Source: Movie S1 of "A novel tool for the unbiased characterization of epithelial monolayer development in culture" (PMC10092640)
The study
The authors grow MDCK (dog kidney epithelial) cells on collagen-coated slides and sort the resulting layers by their three-dimensional architecture, using software that reads the positions of nuclei and actin along the depth of the layer. Organized layers are called Immature (flat cells), Intermediate (domed tops) or Mature (flat tops, well-defined sides). They then compare the properties of cells in each class.

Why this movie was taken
It is the Immature example in a set of three live movies, one per organized class; the layer was judged to be Immature from its appearance. No drug treatment is mentioned. Cell membranes are stained with the lipid dye CellMask Orange; the single greyscale panel appears to be shown inverted, with membrane signal dark. Imaged by confocal z-stacks (1 µm spacing) with a 40× oil objective, Gaussian-blurred; whether a projection or a single plane is shown is not stated. One frame every 10 min, 83 frames (nearly 14 h). No clock or scale bar in the frames.

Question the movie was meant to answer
How do cells in this kind of layer behave in the plane of the tissue over time, and to what extent do they keep or change their neighbours?

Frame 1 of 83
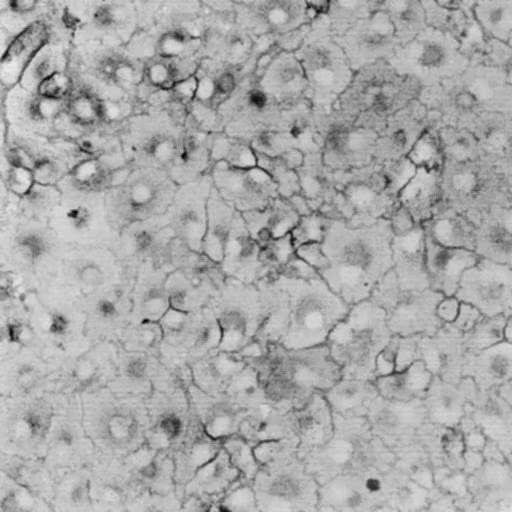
This MDCK layer is a confluent but still flat epithelium: neighbouring cells adhere through E-cadherin junctions coupled to contractile actomyosin, while their basal sides grip the collagen. In MDCK cultures generally, crowding makes cells taller and slows their movement. Before that, cells can crawl, divide and swap neighbours while junctions shrink and regrow, so the sheet stays sealed yet fluid. The movie asks how far cells at this Immature stage move within the plane and whether they keep their neighbours.

CellMask marks the lipid membranes. The cells already tile the field without an obvious gap, but they vary widely in spread area, with broad cells beside clusters of much smaller ones. Most borders are thin, wavy and faint, as expected where flat cells meet along shallow or overlapping edges. Short, dense stretches probably mark taller or folded contacts, suggesting that lateral walls are unevenly built. The pale round areas inside many cells are probably nuclei, which exclude the dye, and the grainy membrane beside them is probably endosomes or Golgi that have taken up dye. A few compact, intensely stained bodies could be debris or dying cells. Toward the right edge, two small, crisply outlined cells of similar size share one dense wall. They look like sisters that have just divided, but a single frame cannot say, nor can it show movement.

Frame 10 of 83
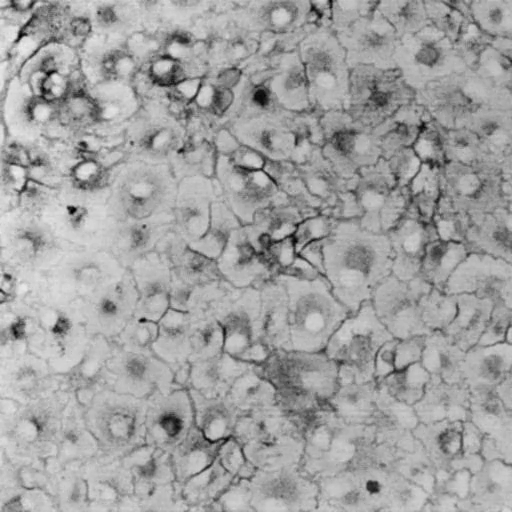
Over these 90 minutes most cells reshape their edges more than they move their bodies. Most large, flat cells keep their pale, probably nuclear regions within about a nuclear width, while their faint margins shift and several gain smooth, bulging fronts. Probably Rac- and Arp2/3-driven lamellae are pushing along or beneath neighbours while basal adhesions hold the cell bodies in place. Many dense contacts, including the clustered junctions near the centre, persist as they bend, so local neighbourhoods are mostly retained so far, although the faint borders could hide small exchanges.

The two small outlined cells near the right edge both respread in place. Their outer outlines fade within about 20 to 40 minutes and their margins extend outward, yet the dense wall between them stays. That fits sister cells re-attaching after division and staying neighbours, and argues against extrusion. In the crowded upper-left region, a second compact, grey body appears at the tip of an existing one about an hour in and grows to similar size. The first neither rounds, pinches nor visibly shrinks, so a small cell entering the optical section from above or below fits at least as well as division.

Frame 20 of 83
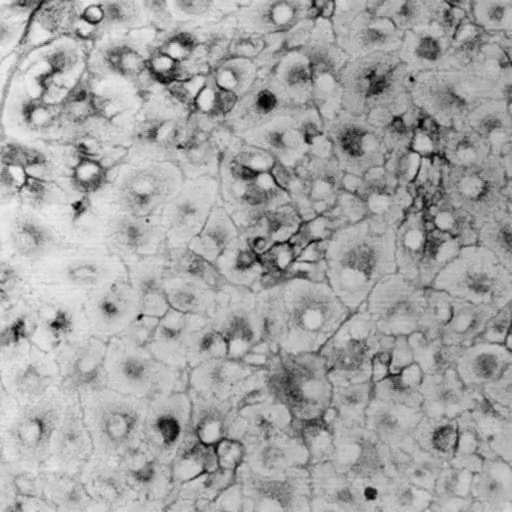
The layer keeps its overall arrangement over these 100 minutes, while small cells become visible and spread within it. In the upper-left corner, a small outlined body gains a smooth lobe on one side about 10 minutes into the interval. The lobe enlarges, and by about an hour two small cells share a dense wall; each then clears inside. A recent division is likely, although no clean pinch is resolved and a cell pushing in from above or below is possible. Either way, small cells claim new contacts here.

Many broad cells still hold their pale nuclear regions almost in place. Below the centre, the zigzag border between two large cells straightens, probably as junctional actomyosin takes up slack or overlap shrinks. Near its lower end, a broad, strongly stained cell draws in its spread margin. To the right of centre, dense contacts become more web-like, perhaps from local crowding and deeper or folded side walls.

Of the two compact grey bodies in the upper-left crowd, the upper one clears inside within about one frame, then loses its crisp outline and spreads around a pale nucleus, while its partner stays compact. Division is still not shown, but a small cell has clearly gained area in the sheet.

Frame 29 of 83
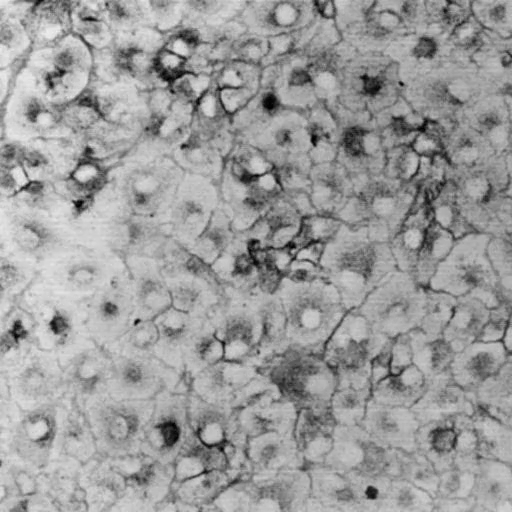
The sheet keeps much of its arrangement while flat cells trade territory, and small cells are still changing shape and contacts fastest. In the upper-left corner, the two small cells flatten and widen but keep the dense wall between them, as expected of sisters rejoining a sheet. In the upper-left crowd, the compact partner of the earlier grey pair stays densely stained for about an hour, then clears within 20 to 30 minutes into a pale cell with sharp, widening borders. Delayed respreading or a cell moving into the optical section would both look like this.

In the right-hand crowd, small pale profiles that lay between two cells with pale, probable nuclei are lost, and an oblique border now runs almost directly between those cells. This is probably a new contact, though overlapping margins could hide what left.

Left of centre, a broad cell rounds out its margin against a wedge-shaped neighbour, tilting their shared border, while the cell beyond the wedge bulges back. Their probable nuclear regions shift little, so this is probably a contest between lamellar protrusion and junctional tension.

At lower centre, a small, sharply outlined cell shrinks, loses its pale interior and its contacts draw together. Constriction, extrusion or overlap by neighbours could explain this.

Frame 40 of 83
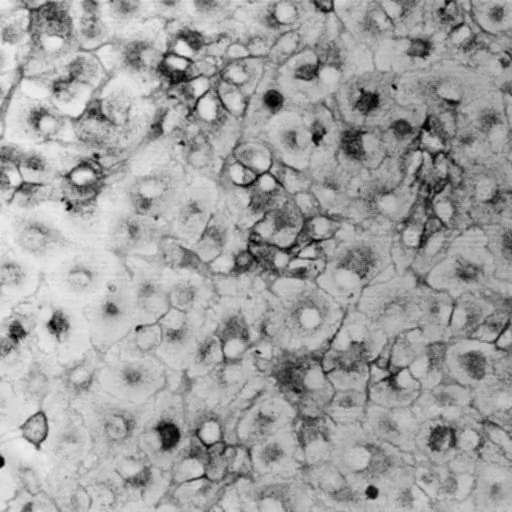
The sheet keeps its broad layout, but individual cells can collapse quickly within it. At lower left, a spread cell with a pale, probably nuclear region draws in over about 40 minutes to a compact, sharply outlined body with pointed corners. The pale nuclear region disappears as it does so, and thin strands stretch from the corners to the cell's former margin. These look like retraction fibres, which hold a cell to the substrate as it rounds, so entry into mitosis is the best reading. It slowly becomes smaller and blunter for the rest of the interval without dividing, so retraction before extrusion or death is not yet excluded. Thin neighbouring cytoplasm probably fills the space it gave up.

At upper left, a broad cell's convex front flattens as the neighbour on its right bulges toward it, leaving a straighter shared border. Protrusion and junctional tension have probably reached a new balance.

Just above the central cluster, a dense, tangled contact clears within about 30 minutes into one small, pale cell with a crisp border, which then enlarges beside two pale cells that were already there. A small cell growing into the optical section could produce this; division or local exchange is also possible, but no pinch is visible.

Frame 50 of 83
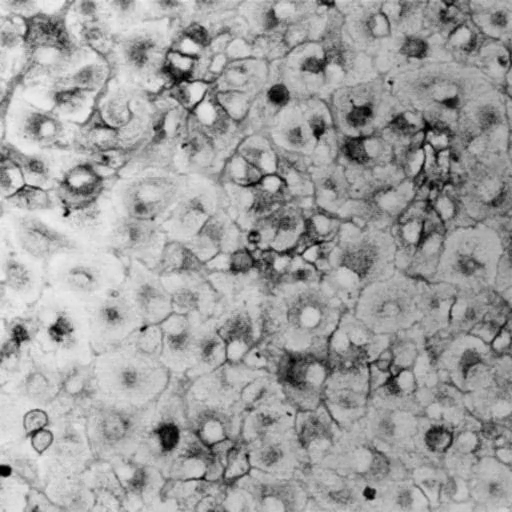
Proliferation is still adding cells to this layer: the compact cell at lower left divides. It loses its points and becomes a smooth round body within about 20 to 40 minutes, pinches at the middle about 70 minutes into the interval, and becomes two touching, separately outlined cells within another 10 to 20, which then enlarge. This confirms its earlier collapse as mitotic rounding, not extrusion or death. An actomyosin ring probably drove the pinch, although chromosomes are unlabelled. The daughters stay side by side, so division itself creates a new neighbour contact.

Elsewhere, broad cells right of centre and near the right edge spread into smoother, rounder discs, probably through lamellar protrusion over or under their neighbours. At upper left, a curved membrane edge sharpens within a broad cell's territory, perhaps a fold or an overlapping lamella. In the central cluster, a small ringed body that was already present now shows two lobes, possibly a vesicle or cell fragment. In the right-hand crowd, the cells continue to shift slowly together past quieter neighbours, so local contacts there are being sheared; most neighbourhoods otherwise persist.

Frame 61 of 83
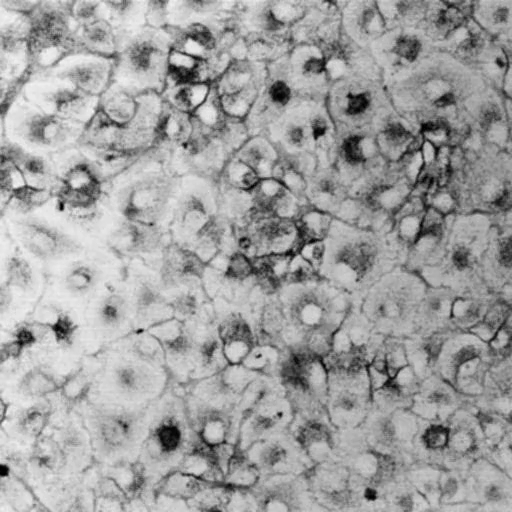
The lower-left daughters finish respreading and rejoin the flat sheet. They enlarge as their outer outlines fade, gone by about 70 minutes into the interval, while the dense wall between them lasts some 20 minutes longer. Faint pale areas, each with a grainy membrane patch on the side away from the sister, are probably their nuclei and regrouping endosomes or Golgi. Cells leaving mitosis typically lose cortical tension and rebuild basal adhesions, which would explain this flattening. A shared wall that outlives the outer outlines also matches the earlier small pairs, which makes recent division a reasonable reading for those.

Above and right of centre, cells with densely stained cores keep their relative positions while their margins shift, so neighbourhoods hold. The broad disc near the right edge becomes angular again, suggesting that protrusion and junctional pull alternate reversibly.

Contacts change more around small cells. At lower centre, a small outlined cell's borders flatten into a horizontal seam, perhaps through junction shortening, overlap or a local exchange. At upper left, the curved edge closes into a near-complete ring, favouring an overlapping cell or a membrane fold around a nucleus over a simple lamellar front.

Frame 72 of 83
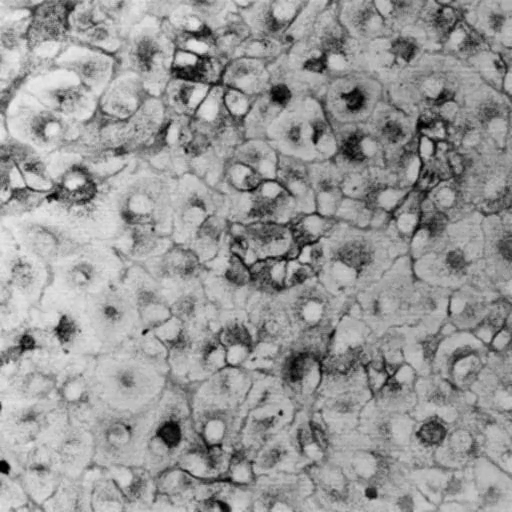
Small cells are rebuilding contacts within the crowded groups while many flat cells keep their places. In the right-hand crowd, a narrow cell with a pale nucleus loses most of its contact with the cell below it. Its lower edge shrinks from about a nuclear width to nearly a point by about 90 minutes into the interval, as a broad neighbour's lobe advances beneath it and a dense, upright wall forms. This looks like the first half of a neighbour exchange; whether the flanking cells then join is not resolved. Junctional actomyosin and lamellar pressure from the neighbour could both drive it.

In the upper-left crowd, borders draw into one compact junction within about 30 to 50 minutes, pinching off the top of the pale oval cell between them. That cell then wedges back up, so no exchange is completed. Just to the right, the lower of two cells that were already paired there rounds and regains a crisp border; this is not a new division.

The near-complete ring at upper left opens into a larger oval profile around a pale, probably nuclear area, strengthening the overlapping-cell reading over a nuclear fold. Above and to the right of the central cluster, a broad cell with two dense cores extends a smooth margin while the cores barely move, consistent with lamellar spreading.

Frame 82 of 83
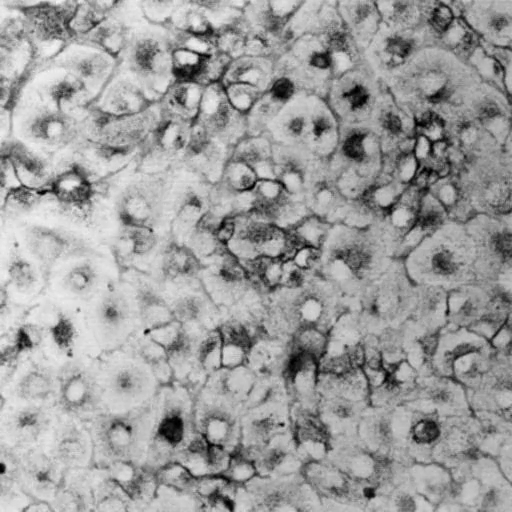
The flat cells are still exchanging territory around nearly stationary cores. The cell with two dense cores rounds its margin into a smooth dome, while the disc-shaped cell to its upper right narrows and becomes angular. Lamellar spreading against a yielding neighbour is probable, although overlap above or below would look similar. Near the upper right, another broad cell also gains a long convex front.

In the upper-left crowd, the compact junction reopens. The pale oval cell widens its top contact to about a nuclear width and pushes its left neighbour's corner aside, so a border that had shrunk to a point has regrown without a completed exchange. In the right-hand crowd, borders draw into a tighter web; two cells with pale nuclei now lie side by side across a short, dense border, and the broad neighbour's rounded front holds the ground it took beneath the narrow cell.

At lower right, a densely stained, ring-like cell keeps its size while the pale spot inside it moves to one side. It neither rounds further nor pinches, so it gives no evidence of mitosis or extrusion.

Over nearly 14 hours, then, this Immature layer remodels its edges continually. Many broad cells keep their neighbours, but crowded groups in the upper part of the field shift by a nuclear width or more and change some contacts.

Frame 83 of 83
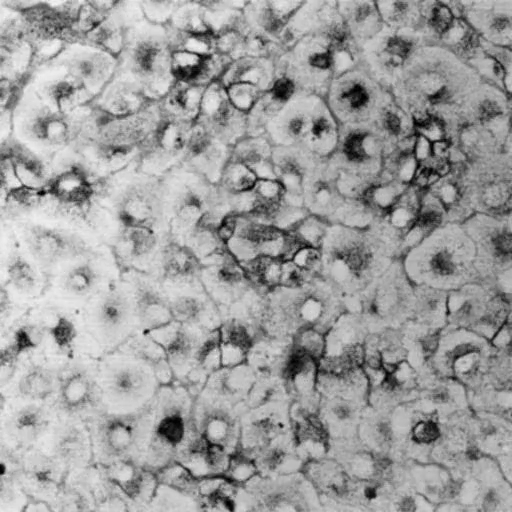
The sheet barely changes in these last 10 minutes: flat cells keep their dense cores, probable nuclei and neighbours, and the cell with two cores holds its domed margin. Large-scale contact remodelling is therefore slow compared with one frame, consistent with the gradual edge shifts over earlier intervals.

Small cells still show the most change. At the right end of the central cluster, a small cell's pale crescent broadens slightly beside dense membrane, probably as the cell swells or shifts through the optical section. In the right-hand crowd, short borders shift slightly within the same web.

The ring-like cell at lower right flattens a little but stays the same size, with no sign of division or departure. The movie ends with a layer that remains fluid at its edges. Many broad cells have kept their neighbours, while the crowded groups have slid and altered some contacts, and faint or overlapping borders may conceal more.

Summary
MDCK cells stay sealed together through contractile, E-cadherin-based junctions, while basal adhesions hold each cell to the collagen and lamellae push its margins outward; this machinery is known from other work and unlabelled here. CellMask shows the membranes. At the start the layer is a confluent mosaic of broad, flat cells with thin, wavy borders and clusters of small cells with denser contacts. Over 13 h 40 min most broad cells shift their margins by bulging, straightening or rounding. Motion is uneven: in the lower half, cell features end about half a nuclear width from where they began, while the crowded groups in the upper half slide by one to one and a half. Small cells change fastest. At lower left, one spread cell draws in by 5 h 20 min, is round by about 6 h 50 min, pinches at 7 h 40 min, stands as two daughters by about 8 h, and respreads by about 9.5 h. Two other small pairs respread around a persistent shared wall and are probably recent sisters. In the upper-left crowd, borders draw into a point by about 10 h 45 min, then reopen. In the right-hand crowd, a narrow cell's lower contact shrinks nearly to a point by 11.5 h. The layer does not visibly become uniform.

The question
Cells in this Immature layer move and change some neighbours, but unevenly. Many broad cells keep their relative positions (frames 1, 50 and 83). In the right-hand crowd, two cells about four nuclear widths apart at the start come within two; small profiles between them are lost and a direct border appears by about frame 30. Nearby, a narrow cell nearly loses a neighbour (frames 64 to 70). Division adds further contacts (frames 47 to 49). The upper-left junction (frames 61 to 82) shrinks and regrows without an exchange. Tracked over 10 h, the membrane pattern here moves a median of about 0.7 nuclear width. In the paper's Intermediate and Mature movies the same tracking gives about a third and under a tenth of that distance, if magnification is equal, so this layer is the most fluid of the three. Cells here are also broader, so the contrast per cell width is smaller. Faint, overlapping borders prevent an exact count of exchanges.

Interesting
1. The lower-left cell loses its pale nucleus and becomes compact about two hours before it pinches, but is fully round for only the last 50 minutes. Slow detachment, with visible retraction fibres, could explain the long approach; a mitotic delay is possible. The division is nearly certain, the cause is not. Imaging H2B with a cell-cycle reporter would time it.

2. Several small cells appear as dense or grey bodies and then clear to pale within 10 to 30 minutes (upper-left crowd, frames 11 to 12 and 25 to 27; above the central cluster, frames 33 to 36). They may be cells rising or inserting into the optical section; division without a visible pinch is an alternative. Confidence is low. Side views from the z-stacks with a nuclear label would decide.

3. Dense cores become more prominent in several broad cells between frames 1 and 83. Staining contrast also rises across the whole field, and in the Mature movie, so gradual dye uptake or display scaling probably contributes, beside collection in perinuclear endosomes or Golgi. Rab11 and Golgi markers, plus a dye pulse-chase, would test it. A thin line runs down between the two cores of the two-core cell in frames 44 to 61, hinting at two overlapping cells; nuclear and junction labels would decide.

